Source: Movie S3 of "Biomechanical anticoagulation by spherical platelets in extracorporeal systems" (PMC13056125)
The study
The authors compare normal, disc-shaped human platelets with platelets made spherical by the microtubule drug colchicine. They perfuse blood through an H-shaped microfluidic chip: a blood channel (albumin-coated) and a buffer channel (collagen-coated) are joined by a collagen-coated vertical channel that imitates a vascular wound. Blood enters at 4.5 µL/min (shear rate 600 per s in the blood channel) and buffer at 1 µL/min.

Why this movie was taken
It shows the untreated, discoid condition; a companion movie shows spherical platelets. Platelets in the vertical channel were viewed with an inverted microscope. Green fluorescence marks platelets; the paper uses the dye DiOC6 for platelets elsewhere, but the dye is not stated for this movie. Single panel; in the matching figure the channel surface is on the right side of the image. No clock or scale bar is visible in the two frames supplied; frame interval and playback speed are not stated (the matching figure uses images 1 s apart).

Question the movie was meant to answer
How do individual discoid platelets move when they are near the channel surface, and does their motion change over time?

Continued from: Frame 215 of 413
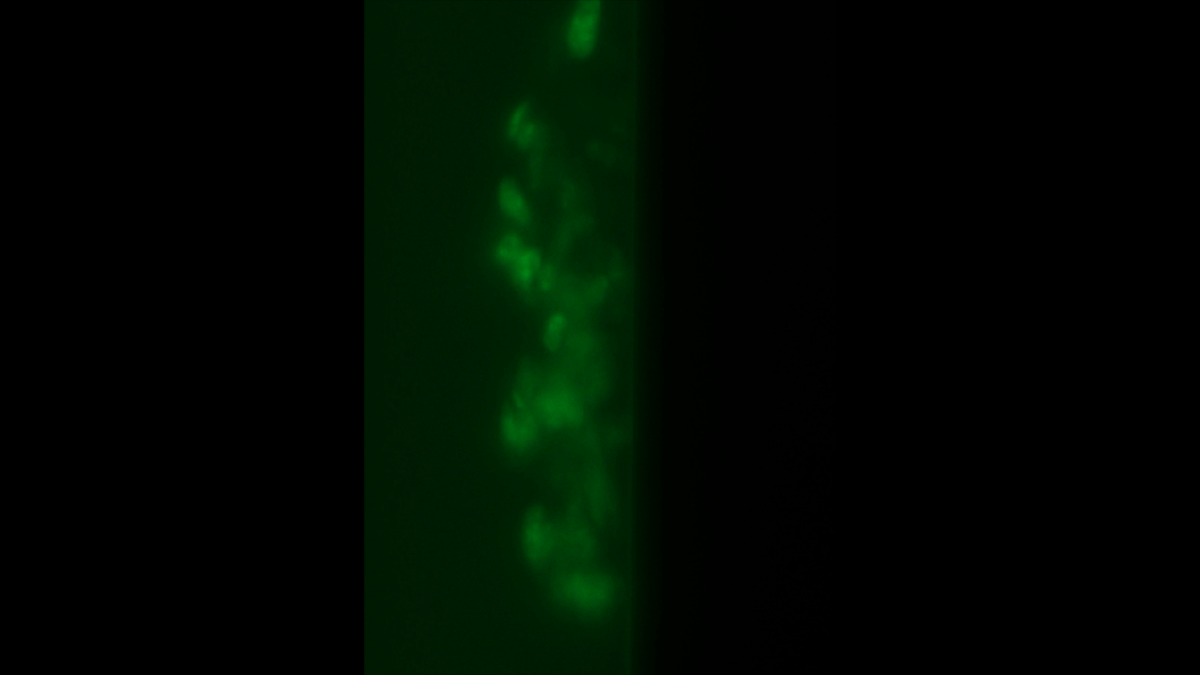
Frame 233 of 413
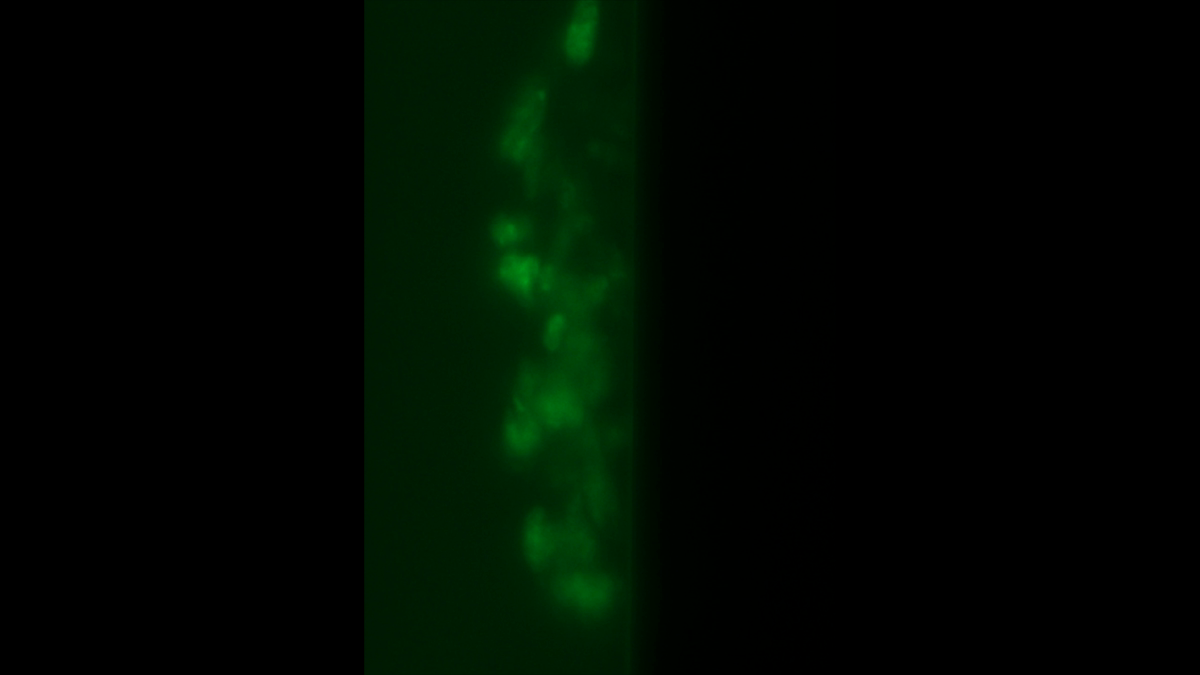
The larger platelet upstream of the bunch is probably sliding past a smaller, fainter one rather than flipping, which weakens my guess at frame 215. Its brighter, lumen-side part moves downstream by roughly half the original profile's length while the fainter wallward part moves much less, so the joint outline turns from oblique to nearly crosswise and looks shorter and rounder. The faint part lies where the first creeper's small neighbour had been and creeps at a similar slow pace. Shear levering a disc's free rim over a wallward contact could look much the same, and nothing yet separates the two parts.

Just ahead, the round platelet presses closer to the first creeper and the two become one compact group, probably gaining contacts, while the cluster beyond holds and the folded pair inches on.

Upstream, the thin platelet and its neighbour abruptly give way to a longer, more diffuse profile with its leading end lumenward. A new platelet has probably landed over them, but the sudden change leaves their identities uncertain.

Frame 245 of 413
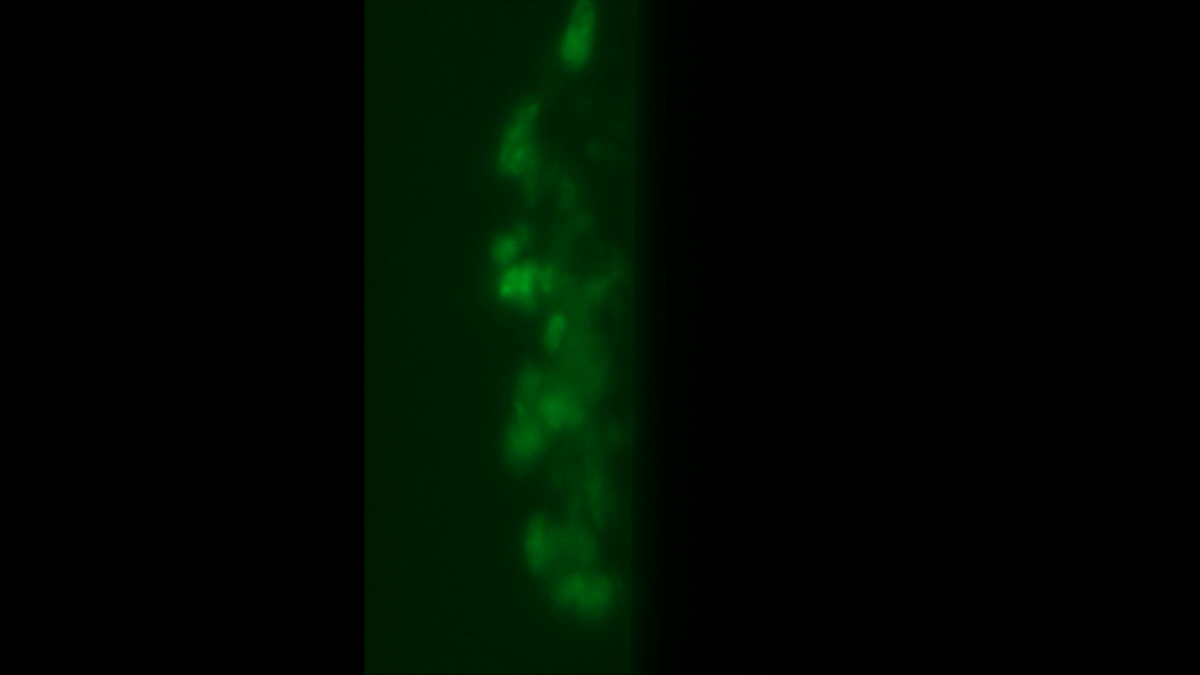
Two outer platelets are now overtaking slower ones on the lumen side. The larger upstream platelet's bright part moves ahead while a fainter wallward part is left trailing, and a notch now divides them. This supports two cells passing each other more than a disc flipping past crosswise, although a disc swinging its free rim forward is not excluded while they touch.

Downstream, the round platelet draws level with the first creeper on its lumen side, so the compact group's front squares off; the small platelet on the group's wallward side stays nearly fixed. Drag is probably greater, or bonds weaker, on the outer cell.

The folded pair has now opened out downstream of its wallward contact. No arm points upstream on the lumen side any longer, and a thin bright strand trails back to the cluster's edge. The end that led when the pair met the cluster now trails, so the pair has in effect turned end over end, slowly and while folded, although part of the arm may be hidden by overlap or focus.

The newly landed long profile creeps about a quarter of its length and aligns more closely with the wall. The cluster holds. The movement comes in a few steps followed by held images, so the final pause does not show arrest.

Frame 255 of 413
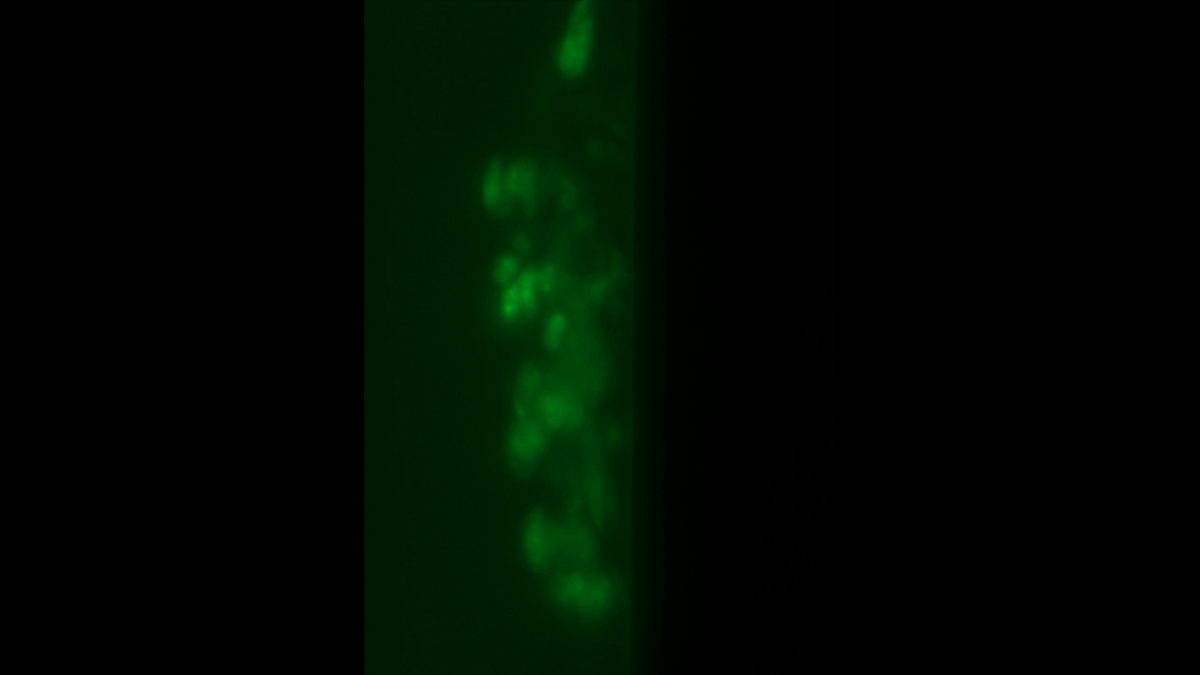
The outer platelets are now sliding past more firmly held neighbours, and this movement separates the small groups. The long upstream profile resolves into two platelets side by side: a thin, nearly edge-on one on the lumen side and a broader, fainter one next to it. This reads less like one disc tilting and more like overlapping cells separating, perhaps the thin platelet and neighbour seen before frame 233, or a newcomer sliding over one of them.

Downstream, the larger platelet advances to touch the compact group while the faint wallward cell parts from it and stays behind as a small round profile. That favours the overtaking reading: the fainter cell is probably the first creeper's former neighbour, and the apparent turn since frame 215 need not have been a flip.

Within the compact group, the round platelet slides past the first creeper to take the lead. The creeper advances less than half as far, beside a wallward platelet that stays fixed, so it is probably gaining support from new contacts, with drag greatest on the outer cell. The elongated platelet at the upstream edge creeps on, the folded pair inches on, and the central cluster holds.

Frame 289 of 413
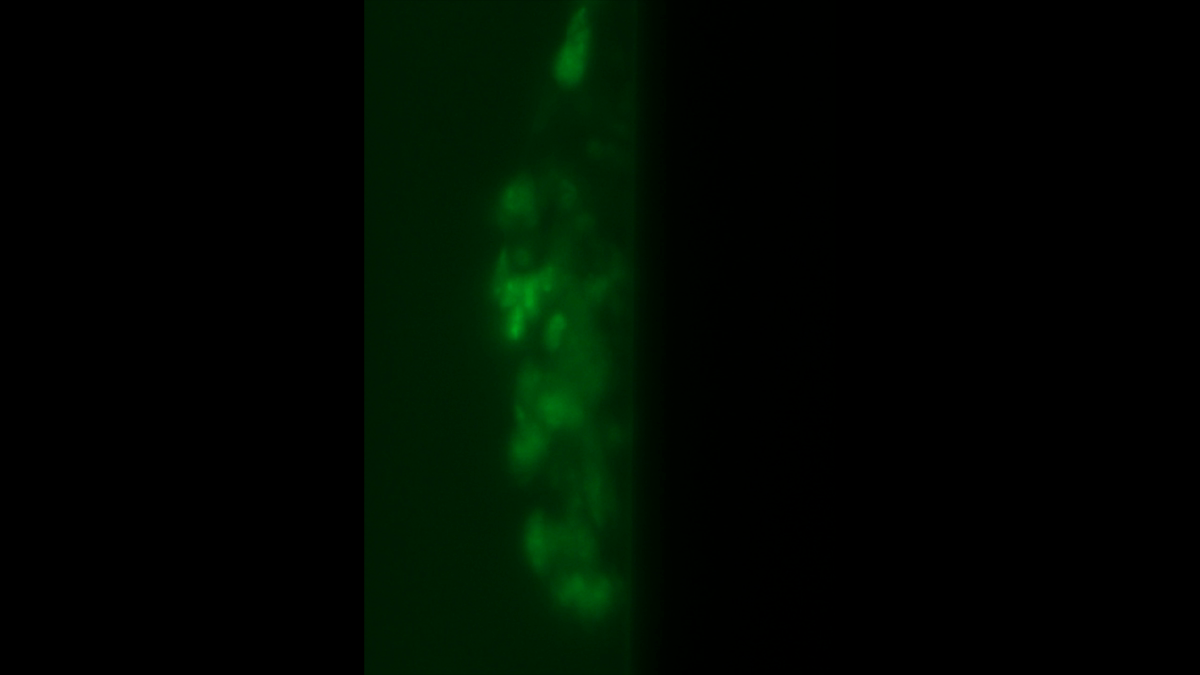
The thin platelet has now broken away from its broader neighbour and been caught again by the compact group ahead. It first slides downstream by over half its length, still bright along its lumen edge and with a fainter streak on its wallward side. In the next image the streak is the brighter part and the lumen flank is diffuse, at the rear of the group. This supports two separate cells in the side-by-side view at frame 255. The change in brightness from one edge to the other could be a disc turning as it travels, but overlap of two cells or a newcomer could look the same. It then narrows to a tapered, nearly edge-on shape, leading end slightly lumenward, and creeps in against the group. A fast release followed by braking fits short-lived bonds, perhaps GPIb–von Willebrand factor.

The platelet behind the group presses into it while the lumen-side front extends downstream past its fixed wallward platelet. The first creeper, now the group's wallward arm, moves only a small fraction of its length. Drag therefore stretches the group along the flow, as unequally anchored cells would allow. The broader neighbour and the upstream arrival creep less than a length; the central cluster holds.

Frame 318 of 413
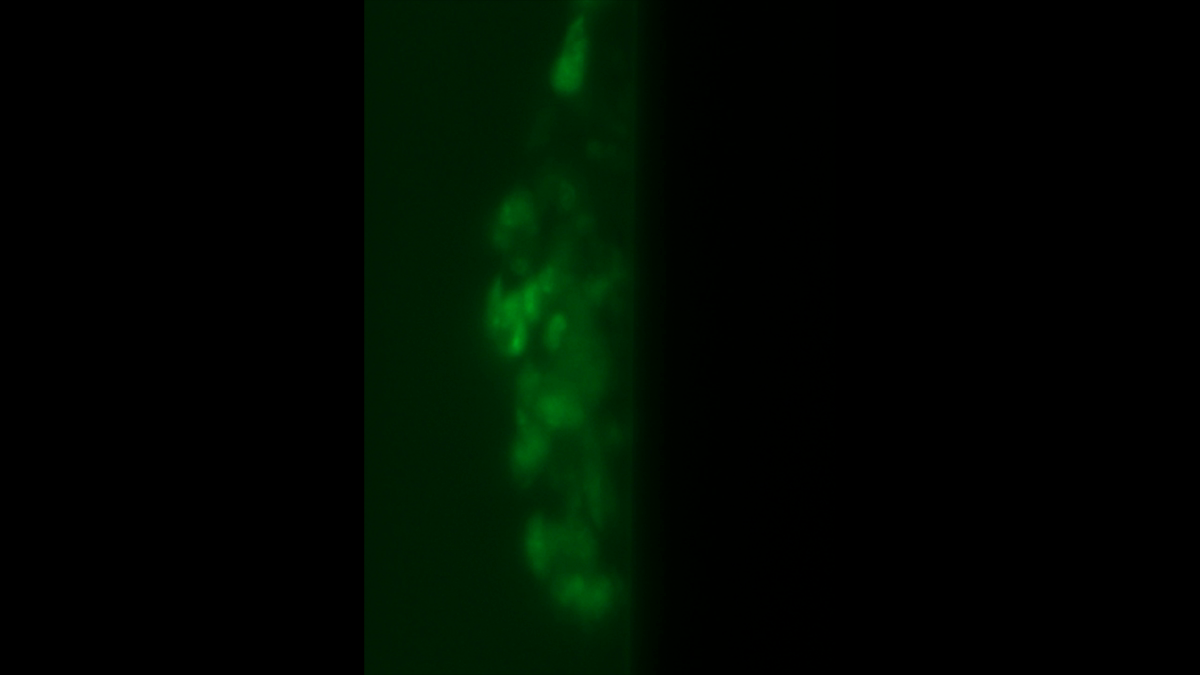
The compact group is now being sheared: platelets on its lumen side slide downstream while the wallward ones hold. The thin platelet caught at frame 289 moves furthest, creeping in small steps along the group's outer flank for about half its length, about twice as far as the group's front. The wallward arm, which is probably the first creeper, and the small platelet beside it hardly shift. Drag is probably greatest on the outermost cell, whose bonds, perhaps GPIb–von Willebrand factor or αIIbβ3–fibrinogen, slip and re-form. So contact with the group slowed this platelet without arresting it. It stays tapered and nearly edge-on, sliding rather than flipping.

Upstream, the broader neighbour creeps only slightly, but a fainter lobe emerges from its downstream, lumen-side edge. This could be a disc tilting, or a second platelet being uncovered, as happened earlier with overlapping cells. The elongated arrival advances a small fraction of its length, and another platelet is just entering behind it. The folded pair inches on and the central cluster holds.

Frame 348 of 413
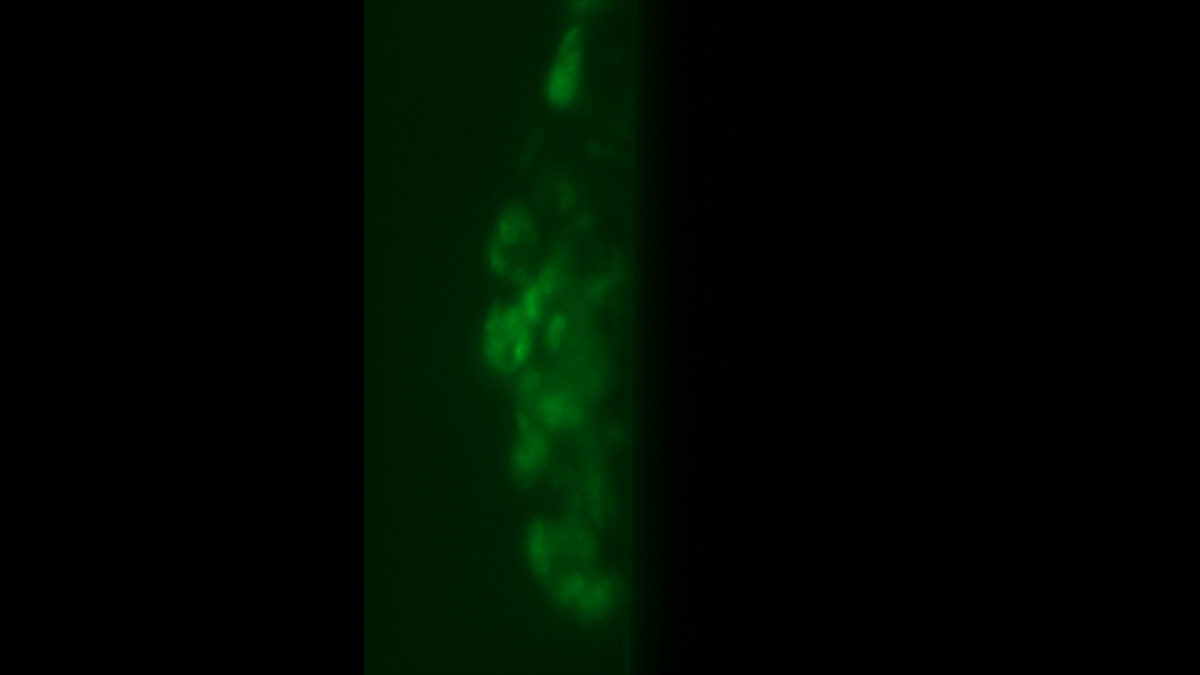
The outer platelets keep sliding downstream over anchored neighbours, and the compact group is reshaped rather than broken. The thin platelet's trailing tip advances about half the cell's earlier length, two to three times as far as the bright platelet at the group's front. Its leading end draws level with that front, making the group's leading edge broad and rounded. Its tapered profile also becomes shorter and fuller, so the disc may be tilting toward face-on, although merging outlines could look the same. The wallward arm stays nearly put as the outer cells pull past it, consistent with strong wallward anchorage and bonds that slip and re-form on the flow-exposed side.

Upstream, the broader neighbour advances modestly while its faint lobe extends downstream into a curved, C-shaped profile. The lobe persists, so it is a real part of this cell or a second platelet; a tilting disc with a visible rim remains possible. The elongated arrival creeps less than a quarter of its length, the folded pair scarcely moves and the central cluster holds. No complete flip is visible.

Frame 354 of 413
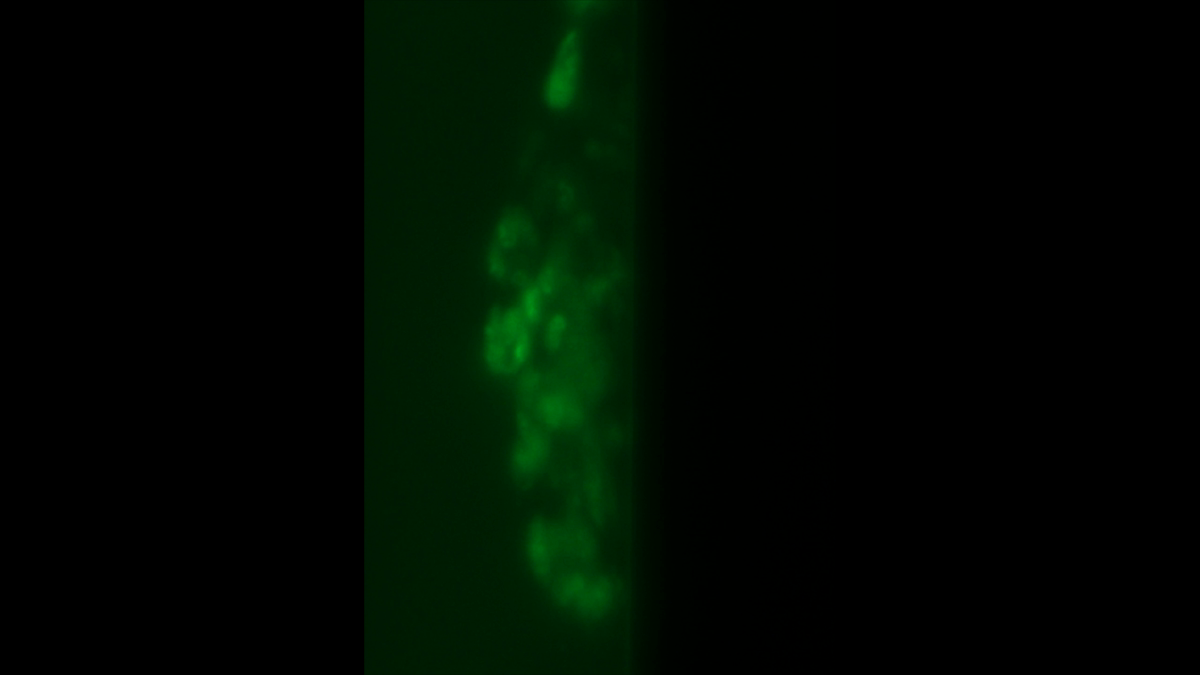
The platelets on the lumen side take two small steps downstream while the rest of the attached layer holds, so the pattern of slipping outer cells over anchored neighbours continues. The thin platelet on the compact group's flank, the C-shaped neighbour and the elongated upstream arrival all shift by about the same small fraction of a length, so similar drag probably moves cells at separate sites at a similar pace. The bright platelet at the group's front barely moves. The wallward arm, the small platelet beside it, the folded pair and the central cluster stay in place.

No platelet turns or flips, and the C-shaped profile keeps its form as it creeps. That persistence makes a brief tilt less likely, but still does not separate one platelet with a visible rim from two overlapping cells. The interval is too short, and the recording too stepwise, to say whether bonds are strengthening.

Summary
Flow pushes discoid platelets along the wound channel while adhesive bonds hold them back. Collagen, von Willebrand factor and αIIbβ3 probably provide these bonds, though none is labelled. From frame 1, a central cluster and a small platelet beside it stay fixed while more lumenward platelets creep past. By frames 29–73, a long platelet, or a pair, has arrived fast and then slides slowly along the layer. It bends against the cluster at 103, folds into a U by 143, and by 245 lies downstream of its wallward contact. Around 197–203, a newly captured upstream platelet turns partway over its wallward end. Other platelets catch up with slower cells and overtake them on the lumen side at 203–255: a round platelet passes the first creeper, and a larger one probably passes the creeper's small neighbour. A thin platelet is released and recaptured by 271–289. From 318 to 354, outer platelets slide over anchored ones. By the last images (about frame 355), a compact group has formed on the lumen side, just upstream of the original cluster. The layer is thus a firm base beneath slipping, rearranging cells. Even one large platelet at its downstream lumen edge creeps about half its length over the movie.

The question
Mostly answered for this condition. Discoid platelets near the surface mainly slide along attached cells, sometimes tilting or pivoting. The best flip-like turn of a single cell is at 189–203. The apparent turn at 215–245 is better explained by one platelet overtaking another. The folded pair does reverse end for end between 103 and 245, slowly and while bent, so I saw no rigid, unambiguous flip. Motion does change for individuals. The first creeper slows by several fold, from about half its length or more per 25 frames at the start to about half its length in the last 100 frames, as it settles against a fixed platelet. The folded pair also slows. The elongated platelet at the upstream edge does the opposite, creeping several times faster after about frame 200. The population therefore does not simply settle, and these opposite trends cannot be a timing artefact. Each image is held for several frames and some steps (29, 105, 203) are probably missing images, so absolute speeds cannot be given. In the companion movie, a spherical platelet keeps a round outline while its internal bright pattern keeps changing, as rolling would give; one cell there does not allow a comparison of adhesion.

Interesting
1. Lumenward platelets slip over a fixed base and overtake one another (frames 103–354). Drag may be greater there, or bonds weaker. I am confident of the motion, not the cause. Test by tracking at known frame rates with GPIb or αIIbβ3 blocked.

2. The long profile folds at the cluster and ends up reversed (103–245). Two joined discs could hinge about a held front, or one platelet could deform and roll over it. I moderately favour a pair. Sparse two-dye labelling with fast three-dimensional imaging, plus αIIbβ3 blockade, would separate these.

3. The elongated upstream platelet has a narrow trailing end while creeping (255–354). Bonds at its rear may be pulling out a membrane tether, as described for platelets on von Willebrand factor, but a tilted disc or overlapping cell would look similar. My confidence is low. High-resolution membrane imaging, with flow stopped or GPIb–von Willebrand factor binding blocked, would show whether the tail retracts or fails to form.

